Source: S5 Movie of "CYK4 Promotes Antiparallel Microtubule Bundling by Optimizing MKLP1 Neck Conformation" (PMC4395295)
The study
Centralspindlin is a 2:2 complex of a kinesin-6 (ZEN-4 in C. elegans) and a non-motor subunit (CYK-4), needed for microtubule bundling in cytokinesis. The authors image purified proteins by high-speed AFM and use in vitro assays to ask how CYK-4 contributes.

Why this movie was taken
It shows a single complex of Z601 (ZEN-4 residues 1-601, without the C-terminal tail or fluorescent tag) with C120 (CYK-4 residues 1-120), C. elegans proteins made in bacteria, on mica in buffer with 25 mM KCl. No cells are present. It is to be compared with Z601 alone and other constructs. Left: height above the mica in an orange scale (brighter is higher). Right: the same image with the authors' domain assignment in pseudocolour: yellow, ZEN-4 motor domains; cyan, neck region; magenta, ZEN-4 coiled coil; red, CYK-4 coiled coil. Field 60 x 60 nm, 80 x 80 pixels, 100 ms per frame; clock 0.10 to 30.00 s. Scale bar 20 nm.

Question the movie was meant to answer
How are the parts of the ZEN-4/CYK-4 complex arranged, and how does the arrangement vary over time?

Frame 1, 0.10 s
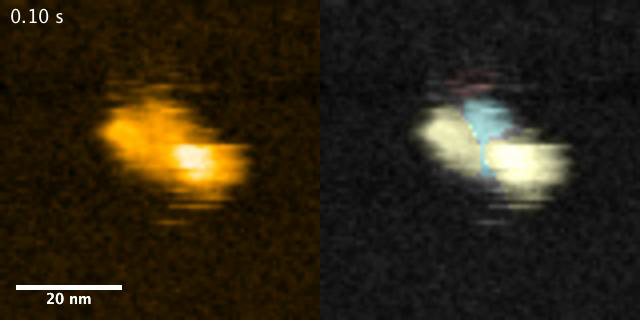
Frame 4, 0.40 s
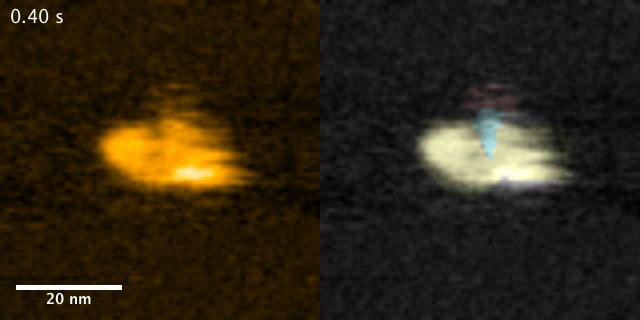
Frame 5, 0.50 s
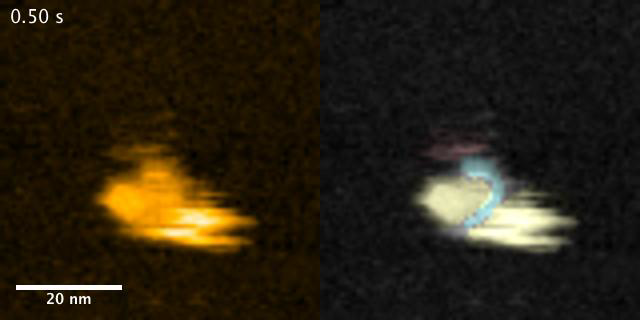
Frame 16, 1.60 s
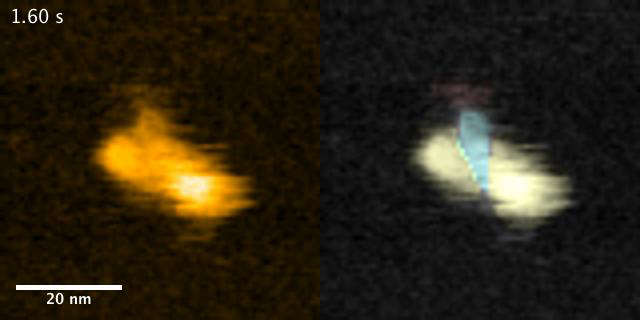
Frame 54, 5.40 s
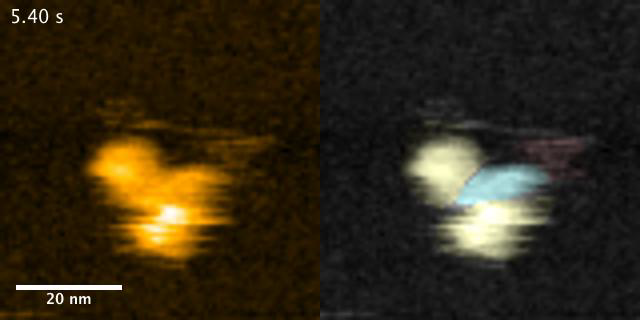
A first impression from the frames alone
Motor spacing seems to depend on which way the motor pair points relative to the scan. The spread poses mostly have the motor pair near the fast-scan direction: 0.10 and 1.60 s (about 15 nm), 7.70 s, 21.00 s, 25.40 s and 30.00 s (about 14-15 nm). The crowded poses mostly have it near the slow-scan direction: 6.40, 22.30, 23.10 and 28.20 s (about 10-11 nm). Several 'openings' in the notes (25.10-25.40, 30.00 s) come with turns that bring the pair toward the fast axis. A spacing internal to the molecule should not depend on image direction. Part of the 9-17 nm range could come from motor streaking along lines, unequal x/y scale, or movement during the raster. Opening could also be truly coupled to turning on the mica. This matters for the comparison with Z601 alone: a 2 nm difference in medians could partly reflect different orientations. The correlation was judged by eye from sampled frames.

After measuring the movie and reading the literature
Motor spacing follows direction in one molecule
In one filmed molecule the outlines of the two motor heads sit about 2.5 nm further apart when the pair lies along the scan lines, but two sister films do not repeat this, line smearing explains only a small part, and the difference the paper reports between proteins stays after allowing for direction.

The question is whether apparent opening of the two ZEN-4 motors belongs to the molecule or to the way a line-scanning tip draws it. The decisive test, scanning the same molecule again at 90°, was not done by the authors and cannot be done here. I therefore separate what is seen from why.

Seen: by outline, in 297 of 300 frames of one molecule, the motors are about 14 nm apart near the fast axis and 11-12 nm near the slow axis; angle accounts for a third of the variance. The association holds inside short blocks, between neighbouring frames and after frame 60.

Against it: the paper measures from a small window at each motor's peak. My automatic version matches its mean spacing but finds no significant dependence over all frames, and none after frame 60, though it detects an injected 20% stretch. Only cleanly split frames keep a peak trend. The first six seconds combine an unusually spread state with one near-fast pose; later visits to that angle are 2 nm tighter. And 0 of 2 comparable films repeat it: Z601 alone is weak or flat, Z601/C40G is reversed.

Why: I first suspected line smearing. Motors are a third wider along the lines here, and a matched simulation yields about 1.2 nm of false spread by outline but not by peak. But direct tests went against it as the main cause. Smooth frames show the effect as strongly as rough ones, and filtering streaks out removes only 13-26%, where it abolishes the simulated bias. A shared x/y scale error is disfavoured by the reversal, and steady drift by the lack of any relation with velocity. What remains is a pose-and-shape association peculiar to this recording, or real coupling of opening to turning on the surface. One molecule per construct cannot choose between them.

The practical worry does fail for these films: with angle standardised, Z601 stays about 2 nm wider than Z601/C120 by outline and 3 nm wider by peak.

In the passages and figures I read, the paper does not test orientation. The nearest opened work, PMC7592071, already warns that raster timing stretches or shrinks molecules and processes a centralspindlin film from the same data. What is left is a caution about outline-based distances in a single film, of low interest for centralspindlin itself.

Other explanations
1. Opening truly coupled to turning, to mica or to tip push: about 25%. For: within-block and frame-to-frame association; S6 reversal in outlines and peaks, unchanged by streak filtering (-1.05 to -1.16). Against: no shared direction across molecules; weak by peak. Untested: 90° rescan.
2. Motor streaking as the main cause: about 15%. For: motors are a third wider along lines than across in S5 (4.39 vs 3.28 nm) and S3 (4.13 vs 3.08), not S6 (3.70 vs 3.65); a simulation matched to S5 width (4.35) gives outline spacing 14.05 vs 12.83 nm, while peaks do not show that bias (11.91 vs 12.33). Against: streak filtering removes only 13-26%; smoother frames show the effect as strongly as rougher ones (+1.50 vs +1.26) and roughness does not predict spacing in fast-axis frames (rho -0.15, p 0.10). S3 has similar streaks but a weak trend.
3. Unequal x/y scale: about 10%. S5 alone fits an ellipse of 1.25, but S3 fits 1.10 and S6 0.89 at the same nominal field, and correction lowers the spread only from CV 0.122 to 0.100. Only a session-specific error could fit.
4. Movement during the raster: about 5%. Mean slow-axis drift -0.015 nm/frame; residual versus velocity rho 0.07, p 0.53. Jumps within a frame untested.

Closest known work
Nearest opened: PMC7592071, Kubo et al. 2020. It says raster asynchronicity can give "shrunk or stretched shape of molecules", and applies a Kalman smoother to a 13-frame HS-AFM movie of mAG-tagged centralspindlin from the source paper's data. Same: data source, general concern. Differs: in the parts read, no motor spacing versus angle and no test on Z601/C120. Left as new: only this angle table, the failure to repeat, and the check that the construct difference survives.
PMC10077026 (opened by keyword): review stating that asynchronicity distorts HS-AFM images.
PMC9833559, PMC7496922, PMC7876049: not opened, search summaries only (orientation inference from HS-AFM; tip effects on binding; same complex on microtubules).

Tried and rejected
Streaking as main cause (my first favourite): per-frame roughness and streak filtering both went against it. One oddity: in Z601 alone, rougher slow-axis frames have wider spacing (rho 0.49, p 0.0002), which fast-axis streaking does not predict. Shared x/y scale error: sign reverses in S6. Drift: no relation. Early epoch alone: outline trend survives frames 61-300. Orientation as source of the construct difference: difference survives. Raw two-lobe fits without the authors' masks: track them only moderately in S5 (rho 0.66, angle error 17°; they still give +0.60, CI 0.32-0.90), so S7 results are weak. S4: spacings bimodal from unresolved or tag-confused frames, not used.

